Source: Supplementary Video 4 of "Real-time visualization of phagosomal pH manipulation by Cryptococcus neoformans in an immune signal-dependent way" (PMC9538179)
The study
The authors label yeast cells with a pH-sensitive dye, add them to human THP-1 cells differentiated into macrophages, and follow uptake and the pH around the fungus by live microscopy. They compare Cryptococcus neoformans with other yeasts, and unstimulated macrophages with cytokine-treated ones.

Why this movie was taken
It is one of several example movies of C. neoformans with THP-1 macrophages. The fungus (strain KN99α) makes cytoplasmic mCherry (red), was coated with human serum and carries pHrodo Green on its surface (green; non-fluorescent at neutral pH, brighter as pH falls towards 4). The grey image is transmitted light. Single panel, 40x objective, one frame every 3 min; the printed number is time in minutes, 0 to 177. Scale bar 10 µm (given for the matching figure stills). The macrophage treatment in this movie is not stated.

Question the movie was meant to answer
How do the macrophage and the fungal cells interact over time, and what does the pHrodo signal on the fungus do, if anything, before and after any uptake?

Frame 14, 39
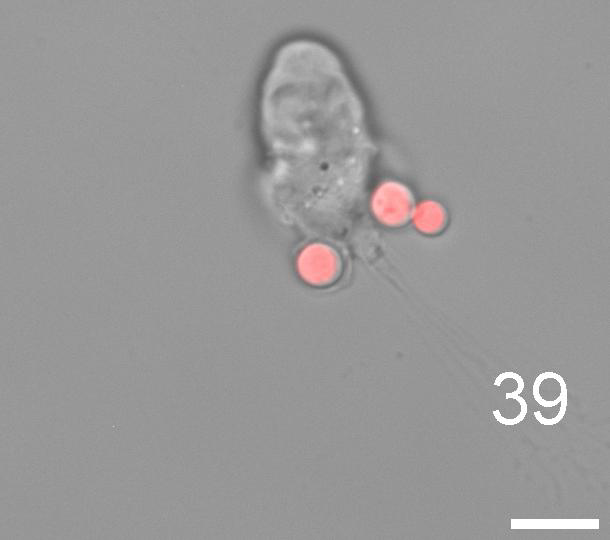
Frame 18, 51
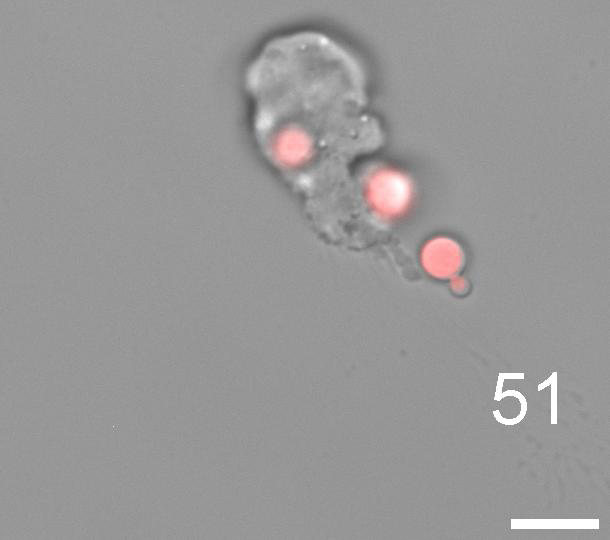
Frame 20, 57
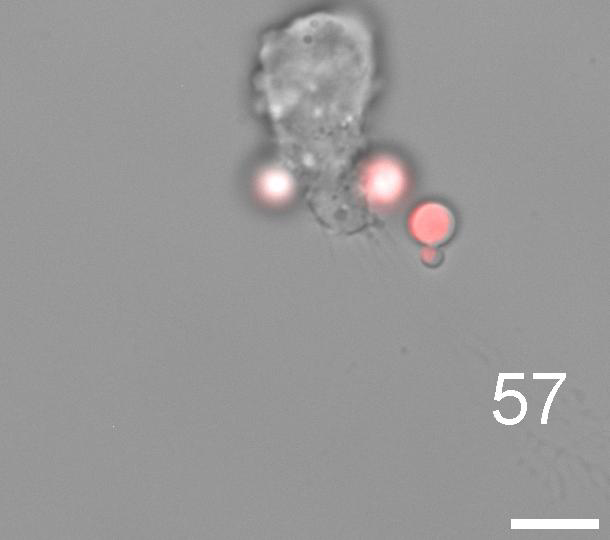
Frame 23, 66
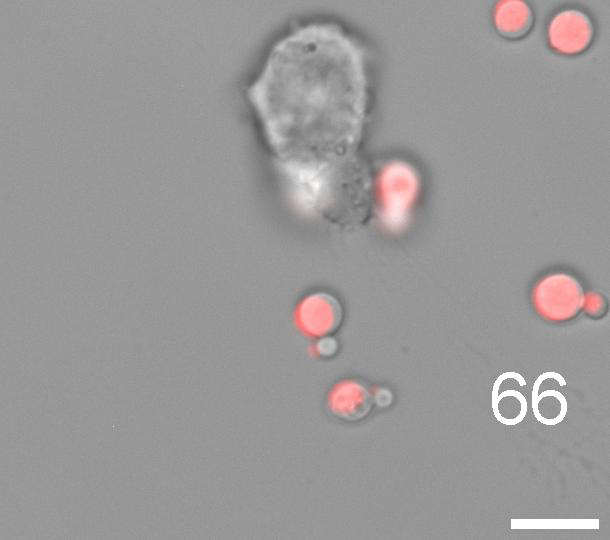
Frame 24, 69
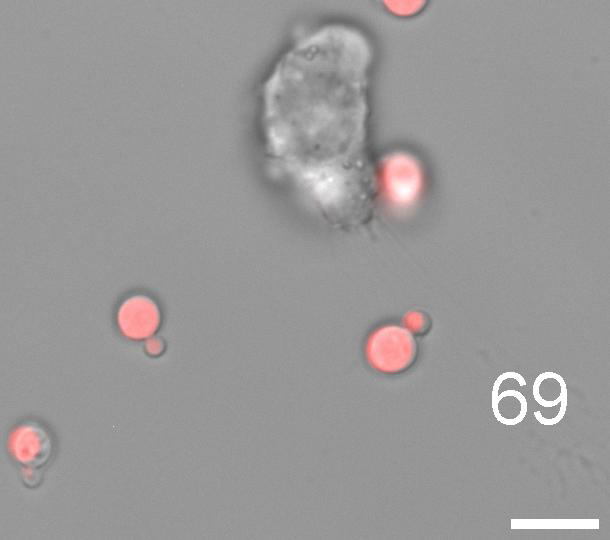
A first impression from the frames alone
The macrophage appears to engulf the towed yeast, then the yeast moves back out of the in-focus outline within about 10 min. Frames show membrane curving around the yeast at 39 min, a thick collar at 45 min, and the yeast well within the outline after a forward jump of several micrometres at 48-51 min. By 54-57 min it is back at and then beyond the in-focus cell edge, blurred and probably raised, without ever showing pHrodo signal. Inference: a cup may have closed around it incompletely and reopened, or the collar may have lifted the yeast onto the upper surface. Expulsion from a sealed phagosome is possible but would be much earlier than the hours cited in the notes. The later entry near 135-144 min would then be a second attempt. If so, 'first time within the outline' is a poor definition of uptake for this fungus.

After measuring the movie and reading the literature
Wrapped yeast returns to macrophage edge, defocused
In one movie, one yeast that a macrophage had wrapped and drawn into its outline was back at the cell's edge within about 10 minutes while going far out of focus, and a single focal plane cannot say whether the wrapping came undone or the cell simply lifted its cargo.

The decisive test, a membrane marker or z-stack showing whether the cup sealed, is missing, so the first reader's explanation cannot be settled. What is seen rests on one yeast in one movie.

The macrophage tows this yeast for half an hour. At 39-45 min a thin membrane contour, then a thick collar, forms round it. In the cell's frame the yeast moves from 13.8 µm behind the cell centre at 39 min to level with it at 51 min, then lies 10-11 µm back at 57-63 min, with the surrounded fraction going from 1.0 to about 0.4. The masks have faults: a false full enclosure at 36 min, and a neighbouring yeast included at 51 min. The pictures agree with the trend, so the observation stands.

The way out coincides with loss of focus. Edge width grows from 4-5 to 9 px by 54 min; red falls from 113k to 27k by 63 min and is back to 113k at 159 min. In Video 2 a yeast carried by a lifted macrophage blurs and returns in the same way. Leaving the in-focus outline is therefore not leaving the cell. The best-supported account is that the yeast rose with the cell's flank.

Whether it was enclosed while it rose is nearly even. For enclosure: the complete contour at 42 min, a raised bright region larger than a yeast until about 129 min, and 8 of 8 followed uptakes elsewhere that did not reverse, though the authors picked most of those as acidifying examples. For a slack or reopened cup: an isolated bead at 57-60 min without visible rim, and a change from a smooth yeast at 48-51 min to a granule-covered, dark-ringed one at 141-177 min. The halo comparison did not separate them. Edge sharpness argues only weakly against a yeast on top. Identity through 66-105 min rests on position. The absence of pHrodo in the first 15 min means nothing, given 22.8 ± 12.7 min to fluorescence. Expulsion is unlikely; the two in Video 8 followed acidification.

Figure 1D uses this yeast as its never-acidified example, printing 42 and then 132 min and omitting the ambiguous stretch. I found no stated test of sealing in the text and Text S1 that I read; Figures 2-4, Supplementary Figures 1-3 and Table S1 were not opened. Retraction from almost enclosed opsonised targets is known from 3D imaging (PMC7948798). None of five other movies repeats the event. What remains is a caution about this one example: one focal plane cannot date sealed uptake.

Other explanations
1. On the upper surface throughout: about 10%. Against: at 45-48 min the red edge (6-7 px) is close to that on the glass (4-5 px). Weak test: blur was already growing at 48-51 min, later in-outline frames also read 8-10 px, and a thin lamella could lie under it.
2. Expulsion from a sealed phagosome: about 5%. It never separated visibly from the cell; in Video 8 the expelled yeasts were green first and appeared in focus, but that is only two events.
3. Display or focus artefact alone: rejected for the sideways shift in the cell's frame; focus and clipping do explain most of the red loss.
4. Different yeast returning at 135 min: not excluded, since red is nearly absent in several frames at 66-105 min and identity rests on position; no arriving yeast was seen at that flank.
Lack of pHrodo at 42-57 min does not discriminate: acidification takes 22.8 ± 12.7 min on average, and 26.2% of M0 events never acidify.

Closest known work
Nearest opened: PMC7948798 (keyword passages). 3D live imaging of opsonised red cells and mouse macrophages; ruffles retracted and reappeared in FcγR- and CR3-mediated uptake 'even when the particles were almost completely enclosed'. Same: wrapping of an opsonised target can be reversed. Differs: membrane seen in 3D, other target and host. Left as new: at most one possible instance with serum-coated C. neoformans, unproven here.
PMC9302974 (opened, passages): C. neoformans exocytosis occurs hours after ingestion; no extracellular yeast at 2 h. Differs: this shift takes about 10 min, with no seen release.
PMC9538179 (source): two NLE events, Video 8, after loss of acidity.
Not opened, abstracts only: PMC3022777 (Dictyostelium, two-lobed particles), PMC3931709 (C. neoformans uptake routes). 7 abstract searches found no Cryptococcus report of a reopened cup; weak evidence of absence.

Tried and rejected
Halo as a test for a host rim: fails. Towed yeast dark minimum at r = 30 px (57-63 min); companion 40, 32, 30 and 22 px at 45, 48, 57 and 123 min, so halo size tracks defocus, and the companion's own state is unknown. Ray enclosure: false positive at 36 min. Red loss as bleaching: rejected by recovery. Clipping alone: rejected, 5% clipped at 63 min yet red about 4-fold down. Stage-drift registration: uninformative, shifts inconsistent because of clock digits and passing yeasts. 'Not on top' from edge width: kept only as weak evidence.

